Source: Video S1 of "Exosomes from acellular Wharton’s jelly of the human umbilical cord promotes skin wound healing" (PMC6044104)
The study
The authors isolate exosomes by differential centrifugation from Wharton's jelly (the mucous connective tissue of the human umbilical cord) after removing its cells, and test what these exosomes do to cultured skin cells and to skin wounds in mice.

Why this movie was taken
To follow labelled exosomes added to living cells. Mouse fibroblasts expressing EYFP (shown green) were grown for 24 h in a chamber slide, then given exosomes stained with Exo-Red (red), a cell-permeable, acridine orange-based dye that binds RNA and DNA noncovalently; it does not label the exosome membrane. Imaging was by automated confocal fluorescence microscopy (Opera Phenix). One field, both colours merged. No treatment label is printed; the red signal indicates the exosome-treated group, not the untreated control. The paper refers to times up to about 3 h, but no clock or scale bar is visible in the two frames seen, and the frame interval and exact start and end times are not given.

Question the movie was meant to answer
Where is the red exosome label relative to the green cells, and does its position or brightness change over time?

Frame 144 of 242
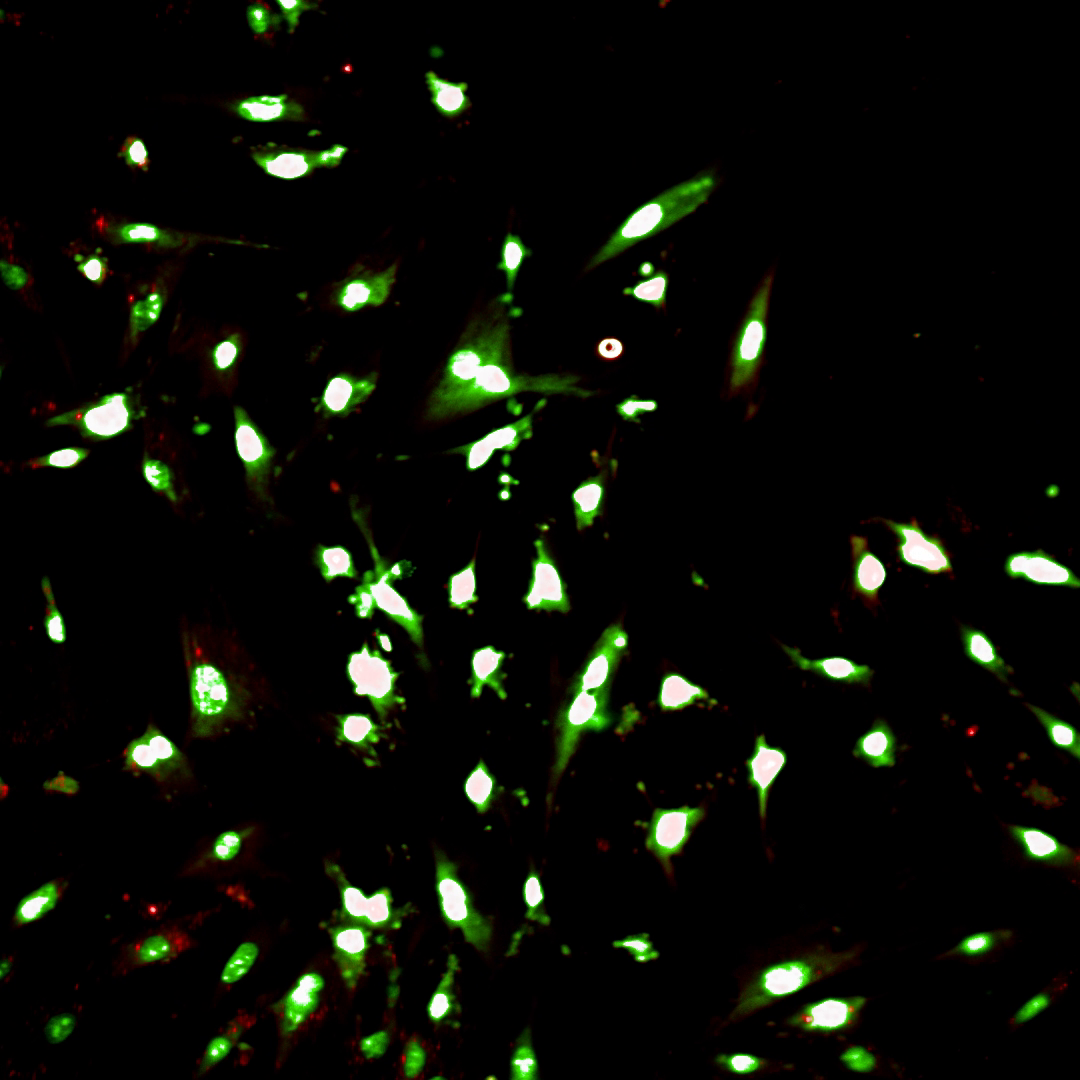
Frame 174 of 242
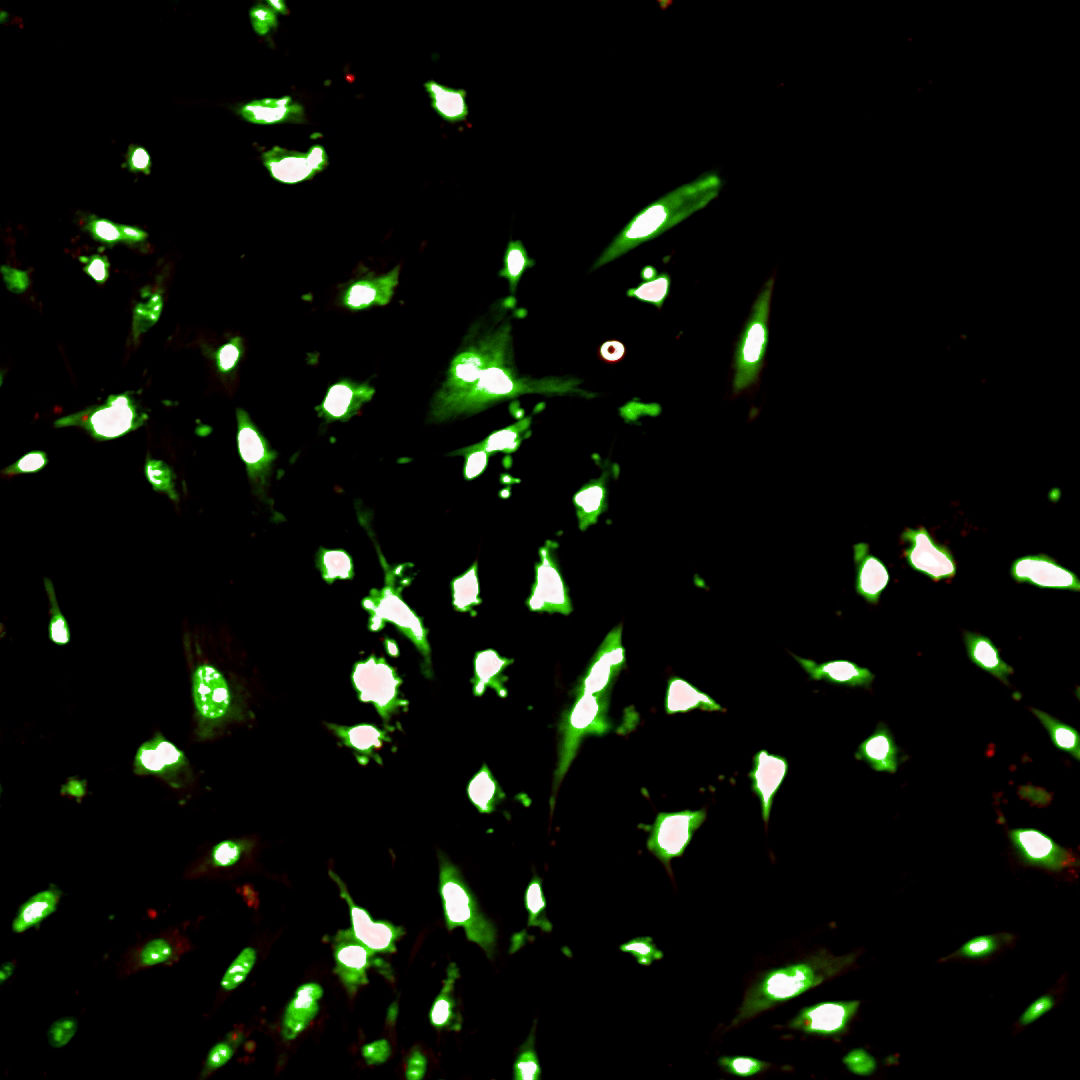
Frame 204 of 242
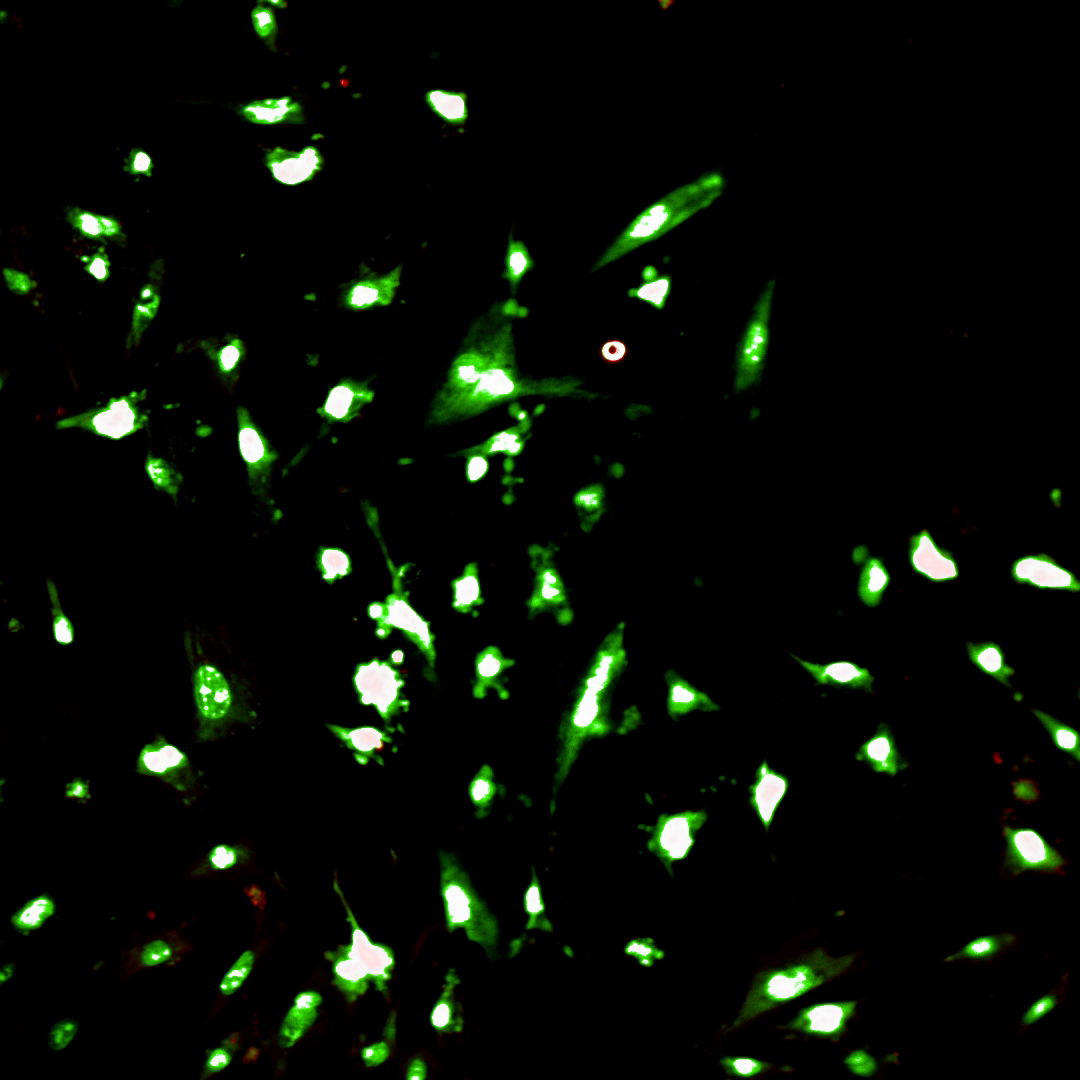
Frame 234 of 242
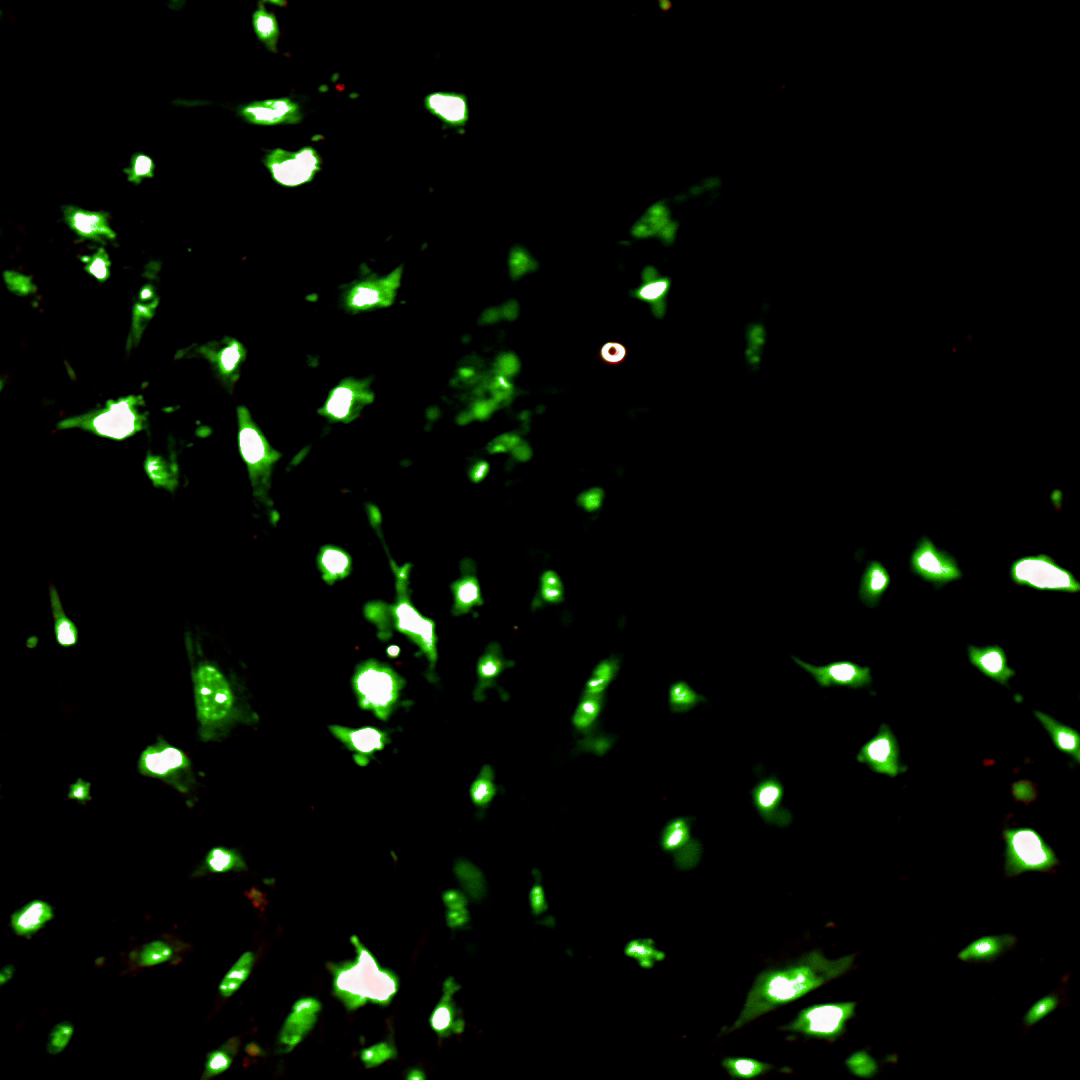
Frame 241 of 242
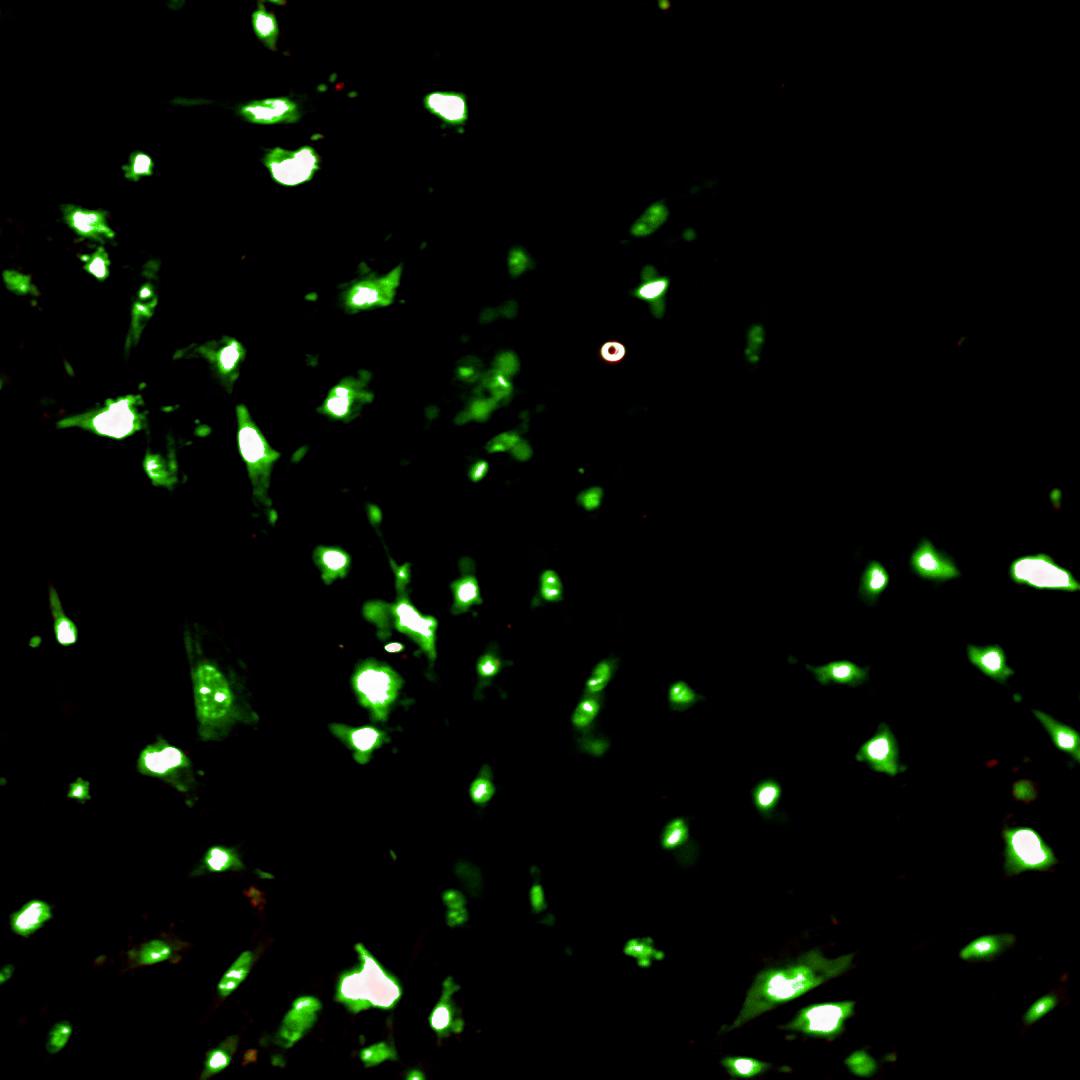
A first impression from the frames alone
Probable lysis is clustered in time and fills an off-centre band rather than a disc. Seen: after about 190 frames with few such events, many cells drop their signal within roughly 30 frames: the triangular cell by 199, its compact and pointed neighbours by 204, the lower-centre spread cell and the double-nucleus spindle by 213, and the two-nucleus area by 227. The affected zone runs down the middle and just right of it. Fibroblasts left of centre that look at least as close to the field centre (the upper-left member of the central group, the spiky clustered mass) remain saturated at 241. This complicates the earlier reading of radial damage. Inference: it could be a shared cumulative-dose threshold under asymmetric illumination, a local effect of low cell density, or spreading death such as a ferroptosis-like wave.

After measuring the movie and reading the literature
Late cell rupture in an off-centre zone
Near the end of one movie, 23 of 66 measured dye-treated mouse cells lose much of their green signal, mostly within about 25 frames and in an upright oval right of the field centre; this most resembles light damage from an acridine-orange-type dye, but the cause was not tested and spreading from the middle is not excluded.

What could not be tested comes first. There is one field, no replicate movie, no illumination map, no dye-treated well kept dark and no membrane-impermeant dye. The cause of the late event is therefore inferred.

The event itself is plain. Cells tracked from frames 61, 101 and 141 almost never lose their peak green signal over 55 frames (0/46, 0/57, 1/55), while 17/55 tracked from frame 181 do. After merging two nuclei of one cell, 23 of 66 cells fall below three quarters of their signal, 17 of them first falling in frames 198-223; three weak falls may be movement, leaving 20 of 63. A ring particle inside the zone keeps its brightness. Several cells show pale balloons beside a dim nucleus, as when a plasma membrane fails.

The zone is an upright oval right of the field centre. Position with a free centre predicts loss better than centred radius in held-out cells (0.923 against 0.858), and just left of centre 0/5 are lost against 12/12 in the middle and right. The first reader was right on both points.

Light damage remains the likeliest cause. Acridine orange under blue light leaks from red to green in fibroblasts, and loaded HeLa cells shrink, bleb to cell size, retract to the nucleus and lose green as the membrane opens. In this movie earlier green rise goes with earlier loss among lost cells (rho 0.66), and early maps lie on the same side of centre as the losses.

Several measurements go against a simple dose account. With all cells, early maps do not clearly beat a centred disc; early signals add almost nothing to position; red-fade time barely orders the losses; and cells matched for red fade still split 0/9 on the left against 12/12 in the middle. Cell state or dye load may account for the edge, on few cells.

Spreading death was judged too harshly before. Neighbours do not die closer in time than chance, but simulations show that this test, once position is removed, hardly sees a wave starting in the middle (power 0.025-0.25), and even the raw test misses most fast ones. Slow or off-centre waves are unlikely; a fast central wave is open, about one in eight.

The paper does not report the event. Its 180 min crop still shows these cells bright, and it reads fading red as uptake. The nearest opened paper, PMC8616321, has the same death sequence; new here are only the setting and the oval with its sharp edge. The practical lesson is caution in reading red loss as healthy uptake in this field.

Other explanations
1. Spreading death, ferroptosis-like (about 12%, raised from 5%). My earlier argument was too strong. Neighbour clustering is null (raw p 0.15, residual 0.74; 0.30 and 0.39 without weak cells), but the residual test is nearly blind to a wave starting in the middle: power 0.025-0.25 for origin (640,560) at 10-40 px/frame, 0.05-0.8 for (588,499). The raw test has 0.78-0.98 power for a central 10 px/frame wave and only 0.03-0.48 at 20-40. Off-centre waves at 10-20 px/frame would be seen (0.93-1.0). So slow or off-centre waves are unlikely; a fast central one is open. Losses do run outward (rho 0.52, p 0.011), which fits both this and dose. Planar front absent (R2 0.04, p 0.64).
2. Cell state or dye load setting the threshold (about 10% as main cause). For: left survivors mostly brightened late (green rise 49-116) and two are very bright. Brightness alone has leave-one-out AUC 0.74. Five cells only.
3. Low density (about 3%): AUC 0.59, adds nothing to position (0.926 to 0.922).
4. Toxicity of dye or exosomes without light, delivered unevenly (about 4%): untested.
5. Bleaching or focus (about 1%): stable ring particle, bright cells elsewhere, balloons.

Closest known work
Nearest: PMC8616321 (opened in passages): HeLa with acridine orange or a derivative, 488 nm scanning: shrinkage, blebs growing to cell size, retraction to the nucleus, green drop with propidium iodide entry, cells nearly synchronous. Same sequence; differs in cell type and free dye. Left as new: fibroblasts given dye-stained exosomes, and an off-centre zone with a sharp left edge in one field.
PMC10459729 (opened): acridine orange in fibroblasts, 488 nm, red-to-green leakage; no late loss seen in the passages read.
PMC5658329 (opened): blue light with acridine orange kills bladder cancer cells, partly by necrosis; light or dye alone does not; an immortalised non-cancer line is spared, which cautions against assuming fibroblasts must die.
PMC11639682 (opened): ferroptotic waves, about 5.5 um/min, erastin-treated cells; no such contiguous front shown here.
PMC6010124 (search only): acridine-orange-loaded exosomes on melanoma cells.

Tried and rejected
Image-centred disc (beaten by off-centre oval for loss); density; brightness alone; planar wave; nearest-prior distance (118 against 130 px by chance, p 0.07, a weak lean towards spreading). Fixed-window loss scan listed many earlier drops that I judged mostly moving cells or retracting blebs without checking each, so tracking replaced it. First red-fade map ran out of memory, redone in a check. My first claim that the wave test had 85-100% power held only for off-centre origins at 10 px/frame and is withdrawn.

